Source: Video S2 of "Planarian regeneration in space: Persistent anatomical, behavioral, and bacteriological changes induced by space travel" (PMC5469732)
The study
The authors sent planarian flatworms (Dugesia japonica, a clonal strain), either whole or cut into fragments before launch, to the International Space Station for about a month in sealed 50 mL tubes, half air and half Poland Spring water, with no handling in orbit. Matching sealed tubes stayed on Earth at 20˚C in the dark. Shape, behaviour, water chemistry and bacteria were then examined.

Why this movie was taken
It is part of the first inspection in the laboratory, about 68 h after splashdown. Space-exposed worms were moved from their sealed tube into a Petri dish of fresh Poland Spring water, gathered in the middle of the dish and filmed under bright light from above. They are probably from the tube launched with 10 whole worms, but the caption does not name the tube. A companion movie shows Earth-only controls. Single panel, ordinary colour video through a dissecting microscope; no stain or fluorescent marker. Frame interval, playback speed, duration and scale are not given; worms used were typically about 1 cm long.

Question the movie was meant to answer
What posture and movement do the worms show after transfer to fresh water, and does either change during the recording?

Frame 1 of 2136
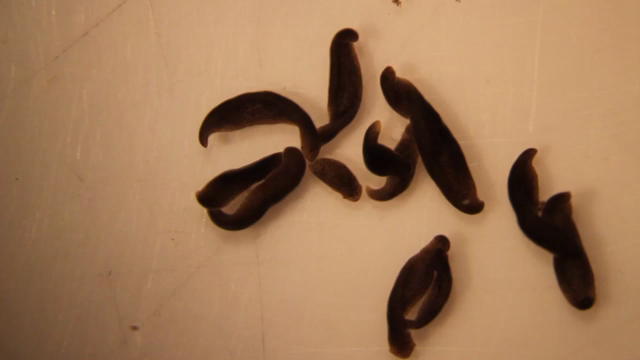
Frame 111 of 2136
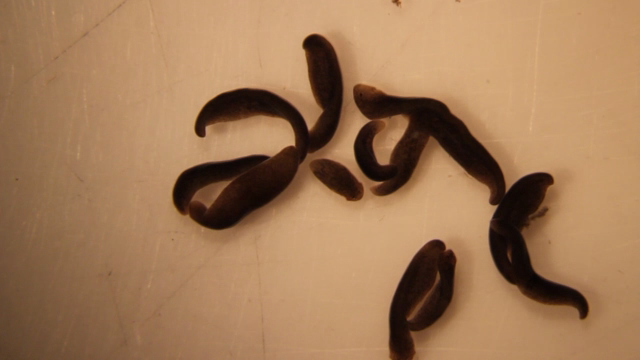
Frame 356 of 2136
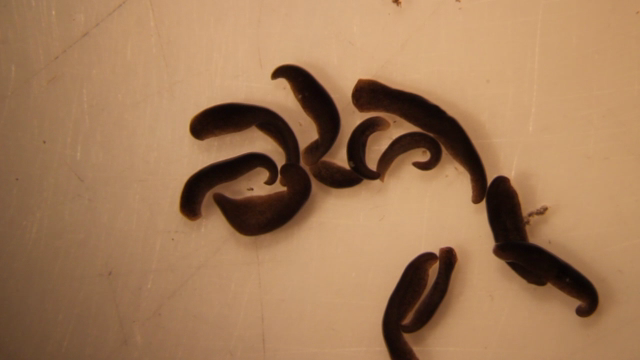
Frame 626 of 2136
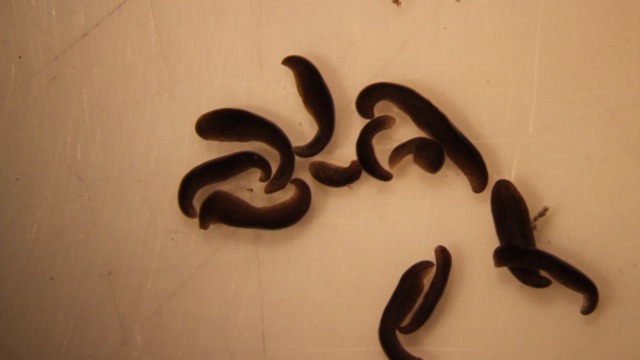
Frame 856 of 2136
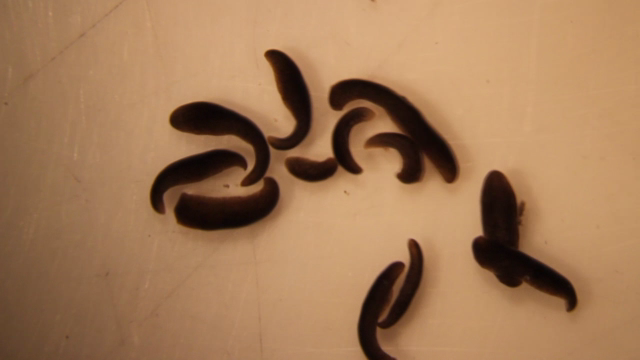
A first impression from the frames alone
Curled, non-gliding state is active cycling rather than paralysis, and does not resolve. Seen: ends unroll, extend and re-hook on separate schedules, the slender worm bends sharply around frames 1404-1436 and then straightens, and no worm leaves the group. Known: planarians normally glide on ventral cilia and avoid bright light. Inference: muscle and local neural drive work, while the switch from contraction to sustained flattening and gliding is missing. Water shock, tube conditions, handling or flight could each cause this.

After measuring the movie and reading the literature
"Paralysed" space flatworms still moved, but ever less
In one dish of about 12 flatworms back from space, described by the authors as curled, partly paralysed and not moving, most kept bending and stretching parts of their bodies at different times, more weakly as the film went on, and none was seen to crawl away.

What cannot be tested comes first: there is one dish of space worms, no frame rate, no time since transfer, no view of cilia and no unmanipulated baseline. Cause and recovery are therefore outside the film.

What is seen is narrower than the first reader wrote. Of 12 visible worms, 11 show sustained outline change above a static corner, and about 7 move clearly out and back; four are weaker and the small worm does not pass. Timing is not shared: peaks in eight ends span more than a thousand frames and correlations centre near zero, though single pairs range from -0.54 to 0.57. The slender worm's bend and return are plain, as are the large worm's extensions and hooking. None of the 12 leaves the group, but centroids could be followed only for two separate pairs.

This is not steady cycling. Outline change falls from 2.31 to 0.62 px per 16 frames, and two ends have median motion below the noise reference. The single large displacement, frames 837-913, is manipulation: all worms shift together against almost fixed stage scratches and a shadow enters. Flow may contribute in the first hundred frames.

The Earth control both supports and weakens the story. The same measure gives 3.18, and one worm travels head-first relative to a hair, about 60 px in 56 frames, so vigorous motion and gliding are detectable. Yet controls also curl, with two closed rings in the last frame, and their activity also falls, more mildly (Spearman -0.49). Curling and quietening are thus not unique to the space worms; flattening, vigour and at least one gliding worm are the difference. The two clips may also differ in time since transfer.

The paper already reports the curled, non-gliding state, hedged as 'somewhat paralyzed', with recovery after one to two hours; only the Fig. 3 caption says 'no movement'. 'Does not resolve' holds only within the clip. Residual movement and its decline are not in the text and figures I opened.

The favoured, inferred account is a transient contracted response to abrupt water change with muscle still active. No missing neural switch is shown. Tube crowding, cold storage and flight are not separated; tube-water chemistry differed, but the tube of 8, which returned 14 worms, was not reported shocked, which speaks against crowding alone. The nearest independent result, D. japonica in capsaicin, pairs contraction with minor oscillation. What remains new is a modest count and time course correcting a description. Filming matched worms from before transfer through recovery, some kept in their own tube water, would decide more.

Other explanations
1. Water or dish motion: explains the 837-913 shift and perhaps part of frames 1-120; about 5% as a full explanation, since later changes reverse at different times in still water (water flow itself was not measured). 2. Ordinary response to gathering, pipetting and bright light: FOR, controls curl into rings and also quieten; AGAINST, they flatten, twist and extend more, outline change is 1.5-5 times higher, one glides; time since transfer may differ between clips. About 25% as main cause. 3. Cold history (about 11-13 C in the last two weeks, Fig. S1, a check, against 20 C for concurrent controls): AGAINST, other space tubes shared it and temperature-matched controls showed no shock. About 15% alone. 4. Crowding or fouled water: FOR, densest whole-worm count except 14 from the tube of 8 (13 returned from the tube of 10); AGAINST, that tube of 8 returned 14 worms and was not reported shocked, and Earth tube of 10 was unaffected. About 25%, can coexist with the best explanation. 5. Spaceflight forces or gravity directly: one of several space tubes reacted; about 10%. 6. Primary ciliary failure: untestable here.

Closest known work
PMC5469732 (opened, source): same animals and curled, non-gliding state with later recovery already reported; left as new is only the count and time course of residual movement. PMC6894859 (opened by passages), nearest independent: D. japonica in capsaicin keep a contracted length with minor oscillations; differs in stimulus and in not describing ventral curling in the passages read. PMC10332155 (opened by passages): C-shapes, corkscrews and contraction in D. japonica under a herbicide formulation; different cause. PMC5743782 and PMC5743785 (opened by passages): debate on double heads; no passage on water shock returned. PMC4182696: search abstract only, simulated gravity.

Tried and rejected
Raw frame differences (dominated by dish shifts). Group centroid as locomotion. Area turning-point counter and 'small' ROI in a check (faulty; replaced). Tip tracker clipped at ROI edge before 1329 (only the bend is used). Transmission: no separation, 0.122 against 0.132. Background registration in strips crossed by worms. Re-arousal by the dish push: 0.90 before, 0.85 after, one event, 12 and 11 intervals; too weak to claim unresponsiveness, so dropped. The corner is an imperfect noise floor: it is a lighting edge, not a worm edge, and varies with threshold. Background correlation after 945 (0.79 to 0.64-0.68) is compression noise limited and does not measure flow. Search for osmotic or pH shock found nothing relevant.

